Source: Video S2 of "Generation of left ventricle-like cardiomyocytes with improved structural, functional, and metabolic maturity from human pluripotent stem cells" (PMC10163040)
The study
The authors differentiate human pluripotent stem cells into heart muscle cells with either the standard WNT-ON/WNT-OFF protocol (Std) or their own protocol aimed at left ventricle cells (LV), and compare the two kinds of cells in flat culture and in engineered heart tissues (EHTs).

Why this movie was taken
It records the spontaneous activity of a Std-EHT, to be compared with an LV-EHT. Day 40 Std cardiomyocytes (about 1 million per tissue) were cast in a fibrin gel around silicone posts; the tissue is filmed at day 14. Bright-field time lapse, one panel, no fluorescent marker: grey levels show only shape and density. The tissue is the strip held between two posts, seen as the round ends at top and bottom. The stem cell line, frame interval and scale are not given for this movie, and no clock or scale bar is visible in the frames supplied.

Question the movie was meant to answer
Does this tissue contract on its own, and if so how often, how regularly and by how much?

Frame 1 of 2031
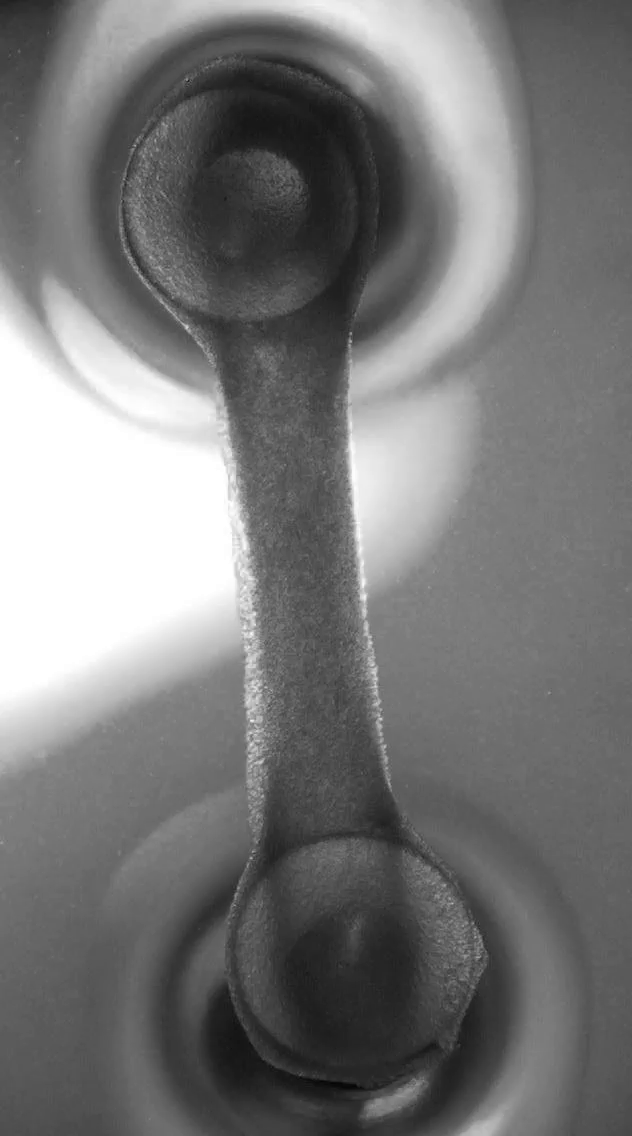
About a million stem-cell-derived heart muscle cells have rebuilt a fibrin gel into one strip of muscle anchored around two silicone posts. In such tissues generally, cells pull on and remodel the fibrin, and the tension between the posts aligns them lengthwise. Their immature membranes can depolarise without a nerve or electrode, through pacemaker currents, rhythmic calcium release and weak stabilising potassium current. Gap junctions spread each action potential, calcium entry triggers release from internal stores, and myosin shortens the sarcomeres; the flexible posts bend inward, store elastic energy and re-stretch the muscle as calcium is cleared. The recording asks whether this Std tissue fires on its own, how often and regularly, and how far it shortens.

After 14 days the tissue is well compacted: a dense, continuous band with well-defined edges, narrower between the posts than around them, and collars closed round both ends. That shape shows the cells have gathered the matrix and suggests standing tension along the strip; no tear or detachment is evident. Individual cells and sarcomeres cannot be resolved, so alignment is inferred. A single frame cannot say whether the muscle is resting or mid-beat, so this post spacing is only a provisional reference for later shortening.

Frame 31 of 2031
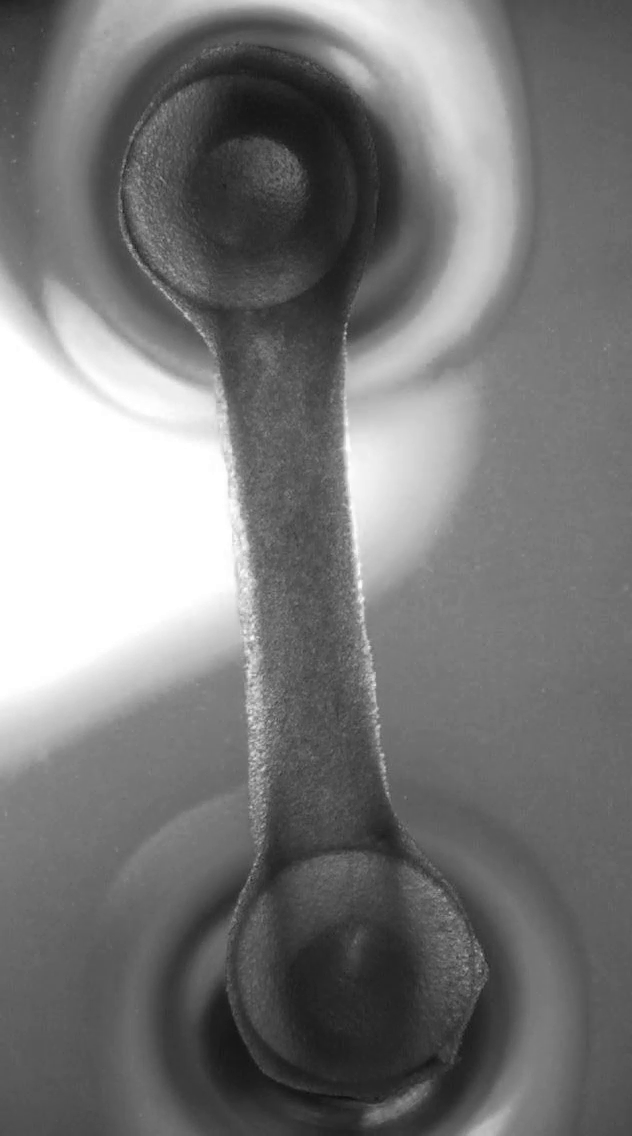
The muscle is relaxing. Both posts move apart, lengthening the free strip by roughly 5%, and the strip slims slightly, as expected when muscle of nearly constant volume is stretched. Opposite movement at the two ends rules out simple drift of the whole tissue. This corrects the earlier reference: the first frame caught the muscle already shortened, so the current spacing is closer to rest.

Most of the lengthening comes in the first 15 to 20 frames, then slows to a near plateau. That course fits the late part of a twitch: calcium is probably being pumped back into internal stores by SERCA and exported by sodium–calcium exchange, so myosin heads detach while the bent posts recoil and re-stretch the strip. The whole strip lengthens without tearing or slipping off its posts, consistent with cells relaxing nearly together. The upstroke was missed, so beat rate, regularity and full amplitude remain unknown.

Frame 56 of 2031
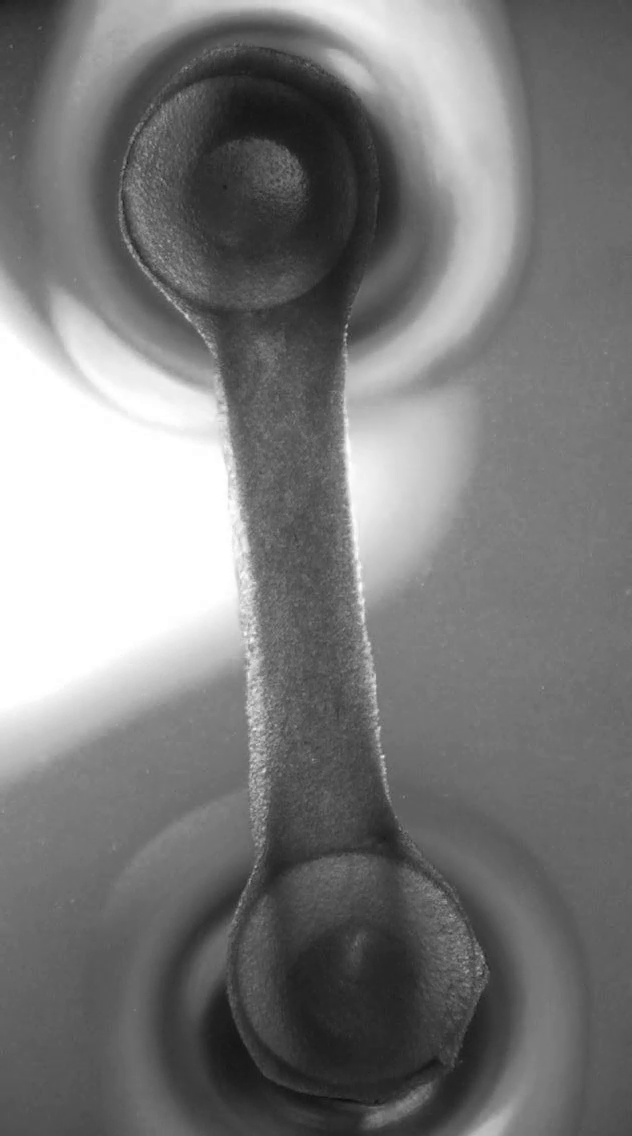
The muscle is resting between beats. Post spacing, strip width and the collars stay essentially unchanged from frame 31 to 56, and any remaining difference is too small to call a contraction. A complete twitch is unlikely to have slipped between the views compared, since the earlier relaxation alone took 15 to 20 frames. This supports reading the plateau as the end of relaxation, and makes this spacing a better resting reference than the first frame.

At rest, the posts' elastic pull is balanced by passive tension in the cells and remodelled fibrin, perhaps with some residual cross-bridge tension. Mechanical quiet does not mean electrical silence: some cells are probably drifting toward threshold through pacemaker currents or calcium leak, which bright field cannot show. The pause is at least 25 frames long, but with only part of one twitch seen, rate and regularity are still open.

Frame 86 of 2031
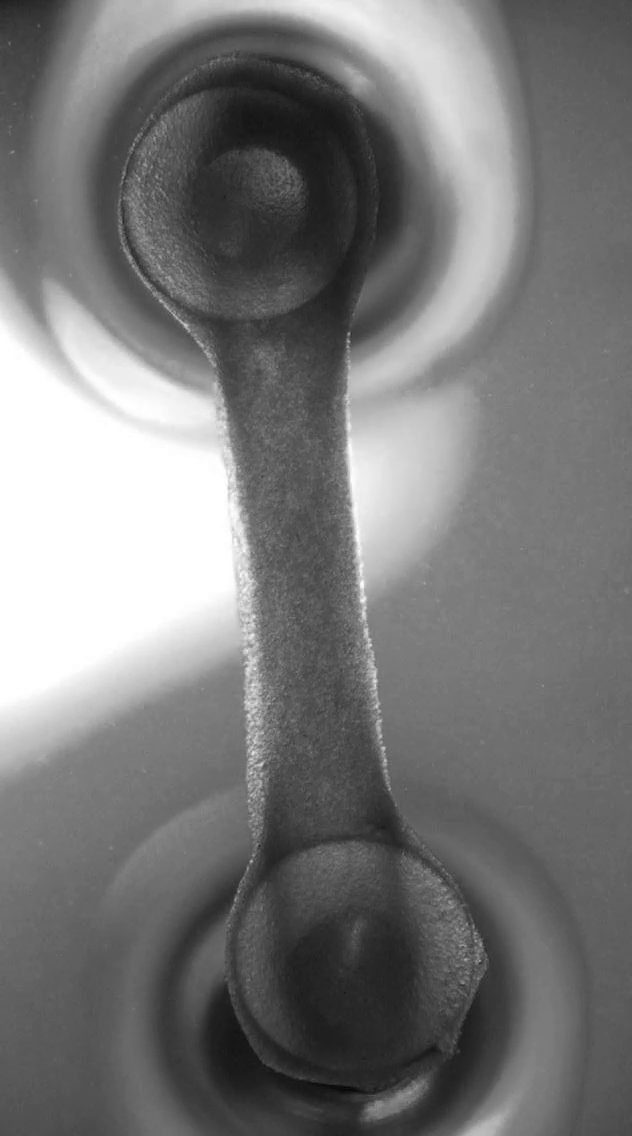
The muscle is contracting again, so the earlier twitch was not a single event. The strip stays at rest until about frame 76, is already about 2% shorter by frame 81 and is clearly shorter at frame 86: both posts have bent inward and the free strip has lost roughly 4.5% of its length. The opposing movement means the tissue is generating force against both posts, rather than drifting.

Some cells probably reached threshold first and gap junctions spread the action potential. Calcium entry would then trigger release from internal stores, letting myosin pull on actin. The two ends move together at this sampling, consistent with well-coupled cells, but the site where the beat began cannot be located.

The quiet phase lasted about 45 frames from frame 31. The earlier peak fell at or before frame 1, so peaks are probably at least 80 frames apart. Whether this twitch has peaked is unclear, and one interval cannot show regularity.

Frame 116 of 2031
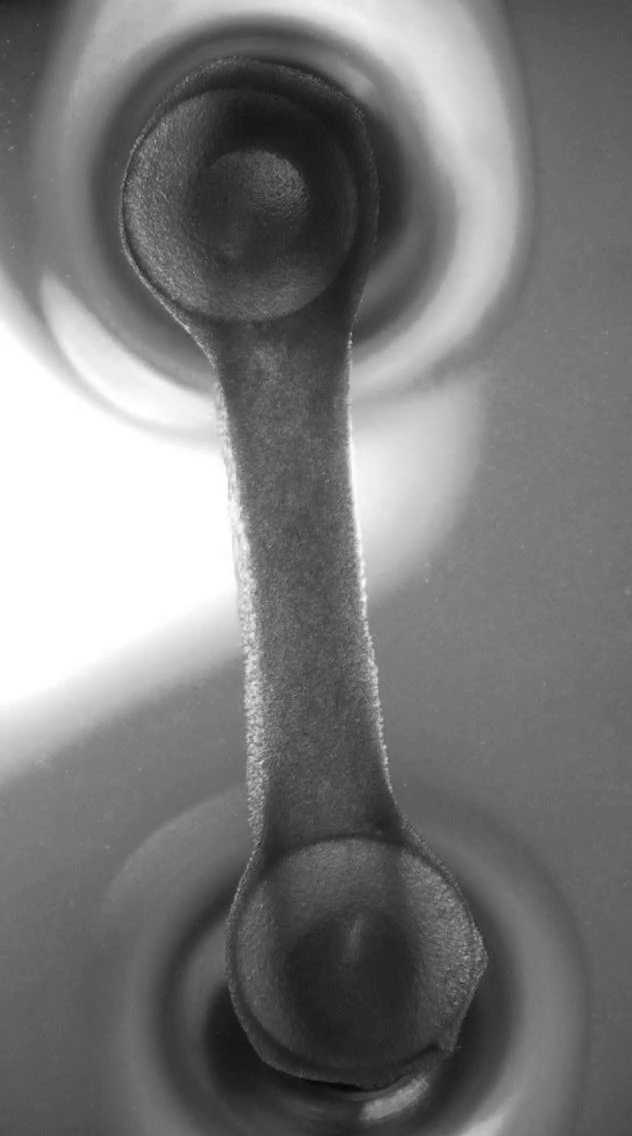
The muscle carries this twitch through its peak and well into relaxation. After frame 86 both posts bend further inward, more slowly than at the start. The strip is shortest around frames 97–105, roughly 7% below rest, and about 5–6% wider at mid-length, as expected when muscle of nearly constant volume shortens. So frame 86 was not the peak, and shortening took about 25 frames from onset. The slowing fits myosin working against posts that push back harder the more they bend, probably as calcium release wanes and cross-bridges approach balance with the load.

By frame 116 the posts have given back almost a third of the shortening, leaving the strip about 5% below rest and still a little shorter than at frame 86. Calcium removal has probably begun, with many cross-bridges still attached, so lengthening starts gently after the peak and gathers speed.

Frame 1 showed the same shortening as frame 116 on the same side of a twitch. It therefore caught a muscle already relaxing, and the two views suggest one cycle of about 115 frames. The matching movement of both ends still indicates coordinated contraction, but regularity needs more beats.

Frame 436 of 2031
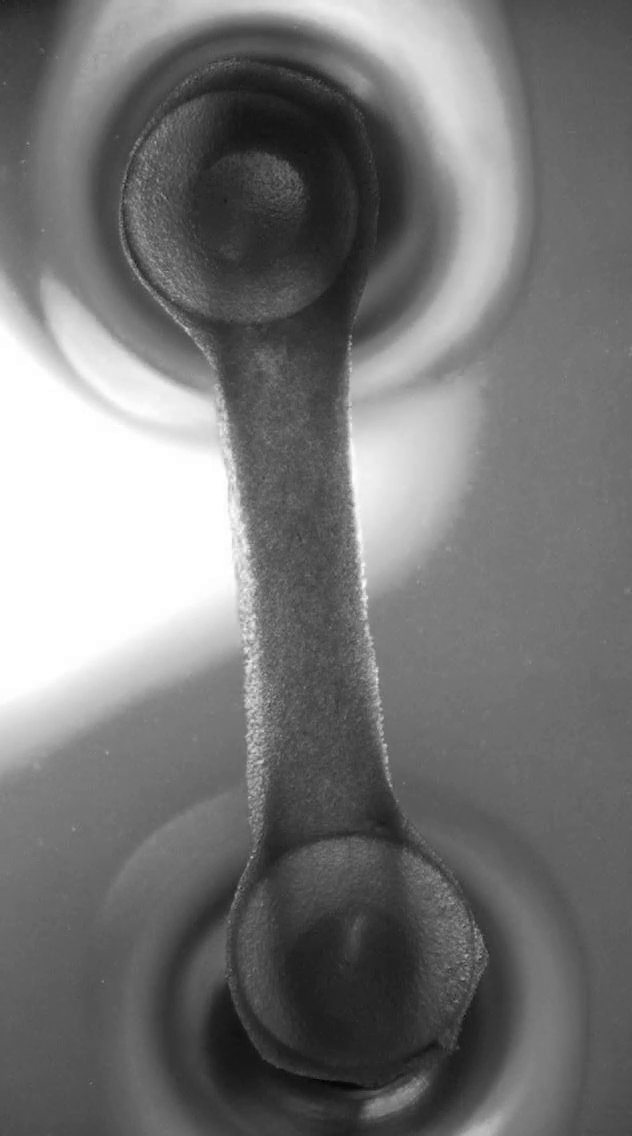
The muscle is keeping a steady rhythm of its own. Two complete, unaided twitches pass here, peaking near frames 217 and 333, and a third has begun by frame 436. In the second, the posts are about half re-spread by frame 350 and nearly so by 364. The strip then stays close to rest until about 425, before both ends draw inward again. Frames 321 and 436 catch nearly the same point of the upstroke, and the last three peaks are each about 116 frames apart, matching the cycle estimated earlier.

Even spacing suggests one dominant pacemaking region, with gap junctions carrying its signal, but its location cannot be seen. The rest, about half the cycle, probably allows calcium stores to refill and membranes to drift back to threshold.

Peak shortening is again about 7%, and at frame 436 the strip is part-way there, about 5% below rest. There is no sign of failing contraction or slipping anchorage. Beats per minute cannot be given without a frame interval.

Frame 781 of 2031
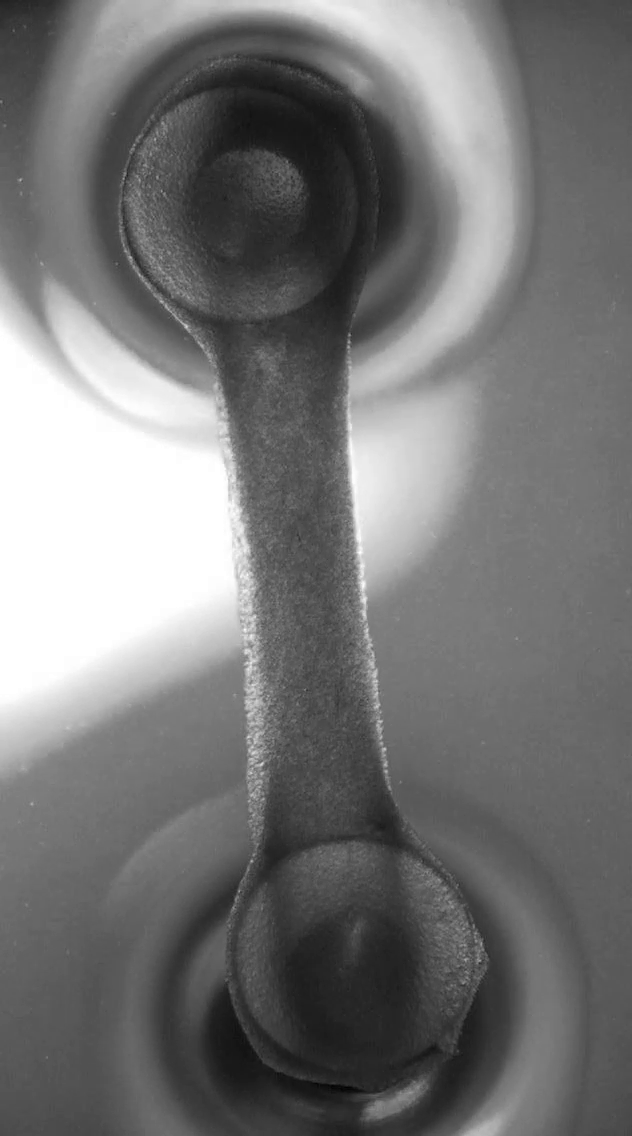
The tissue is still beating on its own with nearly the same timing and strength, so its pacemaking and contractile machinery have held steady. Three more twitches peak near frames 453, 565 and 685, with none missed and none extra. After the last, both posts are mostly re-spread by frame 709, and the muscle rests until about frame 770 before contracting again by frame 781. Each beat shortens the free strip by about 7.5%, and rest returns to the same post spacing. Calcium release and removal are therefore probably balanced from beat to beat, with no sign of fatigue, contracture or slipping anchorage.

The upstrokes begin roughly 110 to 119 frames apart. The beat peaking near 685 came a little early and the present one a little late, so frame 781 finds the muscle slightly less shortened than frame 666. Those offsets cancel and do not amount to a slower rhythm. Small differences in how fast pacemaker cells drift to threshold could explain them, but the recording holds a few repeated images, so variation of a few frames is not necessarily biological.

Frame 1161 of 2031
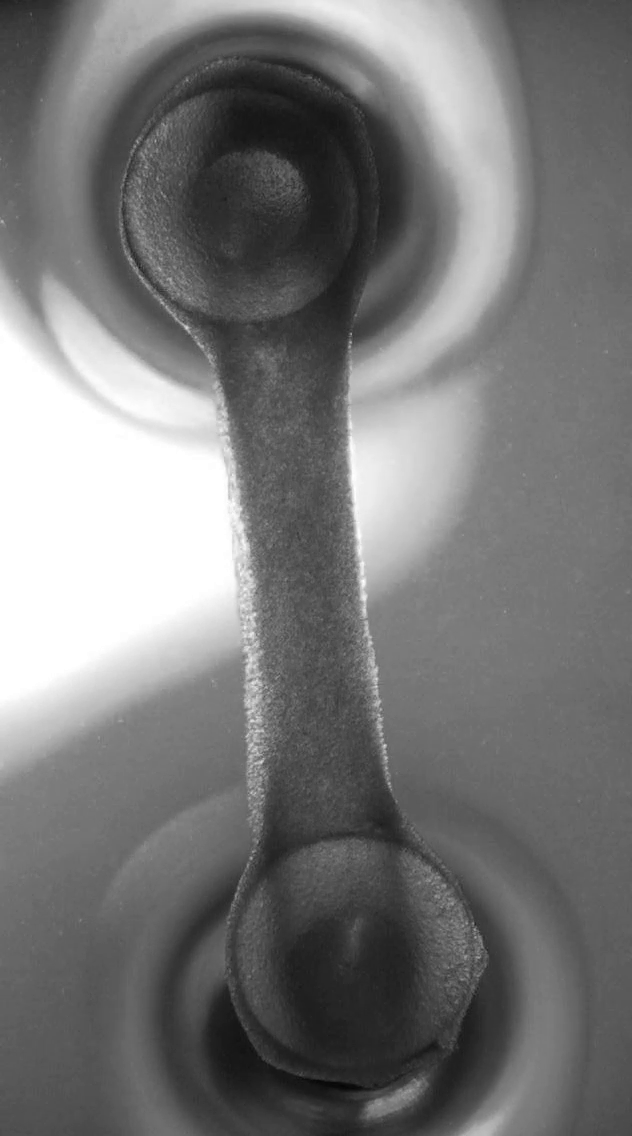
The tissue still paces itself at the same rate and contracts as strongly as before. Four twitches peak near frames 797, 917, 1033 and 1149, with none missed. Their upstrokes begin about 115 to 120 frames apart, averaging about 117, within the scatter of the earlier beats, so the cycle has not measurably lengthened. The early-and-late pattern of the previous beats is best read as ordinary jitter around one pacemaking rate.

The muscle is midway through relaxation at frame 1046, mostly re-stretched by 1060, and rests from about 1075 to 1118. Both ends are drawn inward by 1132 and the strip is shortest near 1149. At 1161 it has given back almost a third of its shortening, as calcium is probably being cleared and cross-bridges detach. Frame 1046 was slightly further into relaxation than this.

Peak shortening remains about 7.5%, and the collars still hold both posts. Calcium handling and cross-bridge force therefore show no visible decline.

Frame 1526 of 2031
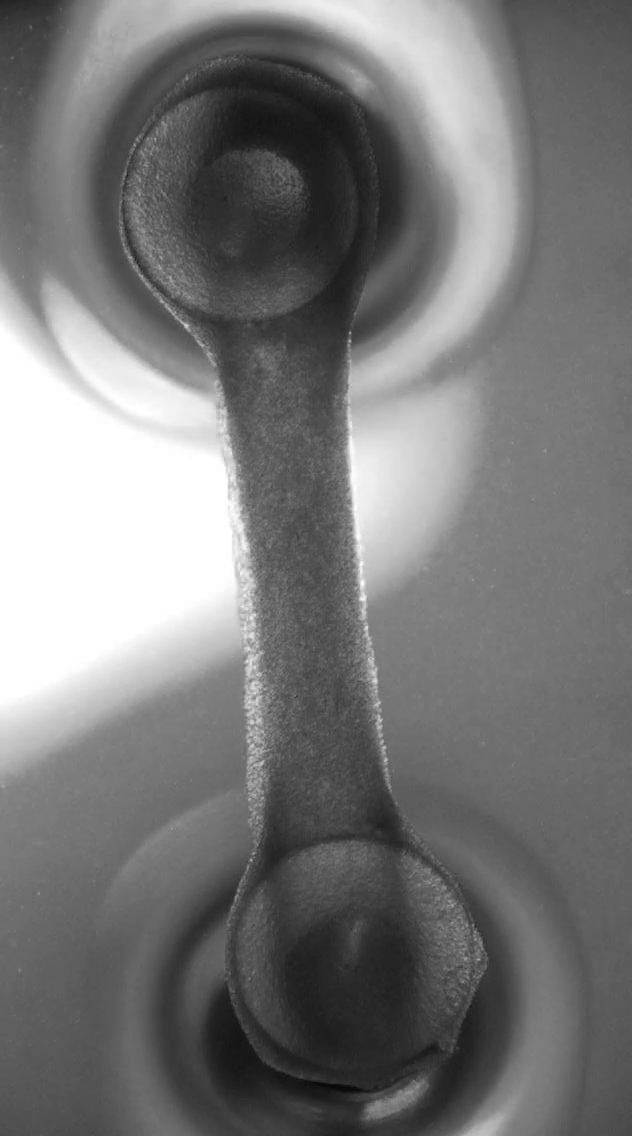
The tissue is still pacing itself with undiminished strength and no sign of slowing. Three twitches peak near frames 1269, 1385 and 1505, and their upstrokes begin about 115 to 119 frames apart, again averaging about 117. Pacemaker currents and calcium cycling are temperature-sensitive, so a steady rate also argues against marked cooling on the microscope.

In the latest cycle the muscle is mostly re-stretched at frame 1411, rests from about 1425 to 1470, is drawn inward by 1483, and is shortest around 1501–1505. At 1526 it is relaxing, but clearly less relaxed than at 1411, 115 frames earlier. The beat began on time, so it is this twitch that looks longer: it stays above half its shortening for about 46 frames, against about 35 usually. Slower calcium removal in one beat could do that, but the recording repeats an image around frames 1509–1513 and then jumps, so the lengthening is at least partly a playback effect.

Peak shortening remains just over 7%, and the resting spacing and collars are unchanged. The muscle shows no loss of force or incomplete relaxation.

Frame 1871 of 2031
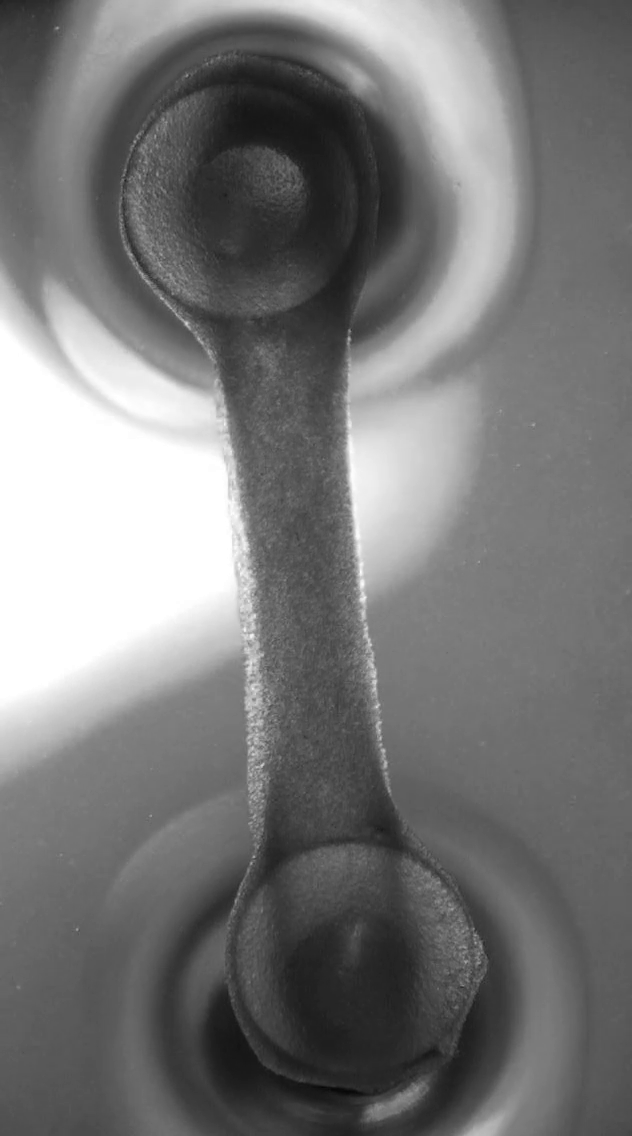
The tissue still paces itself at its original rate and with full force. Three twitches peak near frames 1621, 1741 and 1857, and their upstrokes begin about 114 to 122 frames apart, averaging 118. That is the same rhythm as before within a few frames, with no drift in either direction, as expected if one dominant region keeps reaching threshold at a nearly constant rate.

In the latest cycle the muscle is relaxing at frame 1756, mostly re-stretched by 1770, and at rest from about 1785 to 1828. Both posts are bent well inward by 1842, the strip is shortest near 1857, and it is lengthening at 1871, where it nearly matches frame 1756. These twitches last about as long as most earlier ones, so the prolonged relaxation around frame 1526 was confined to a single beat.

Peak shortening is still about 7.4%, and resting spacing and collars are unchanged. Calcium release, calcium removal and cross-bridge force probably still balance from beat to beat, without visible fatigue or contracture.

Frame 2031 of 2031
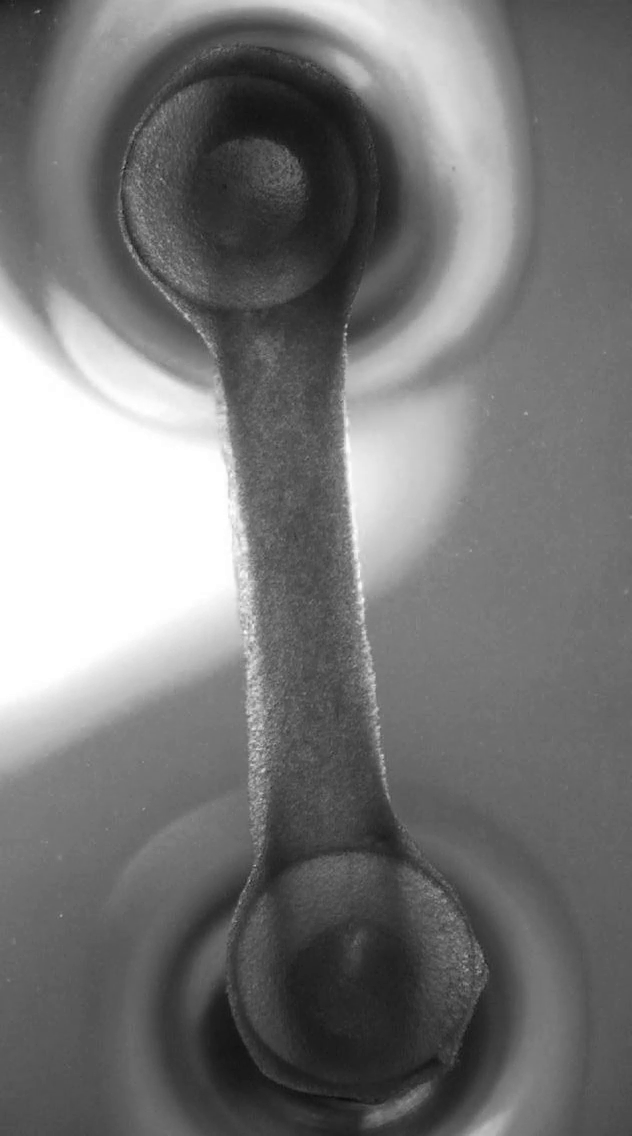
The tissue ends the recording at rest after one more full, unaided beat. It is quiet at frames 1916–1945, strongly shortened by 1959 and shortest near 1973. It is relaxing at 1988, mostly re-stretched by 2002, and at rest by 2031. Shortening within about 25–30 frames and rest nearly regained about 30 frames after the peak suggest that calcium release and removal still work promptly.

Frame 1988 nearly matches frame 1871, so this cycle lasted about 117 frames. From the peak near 101 to this one, sixteen cycles average 117 frames, with no beat missed or added. Single intervals vary by only about 3%, without a trend, as expected of one dominant pacemaker region, and some of that scatter may come from uneven frame timing in the recording.

So this Std tissue contracts spontaneously and regularly, shortening the free strip by about 7.4% each time, with opposing post movements and no visible fatigue or contracture. A rate in beats per minute remains unresolved.

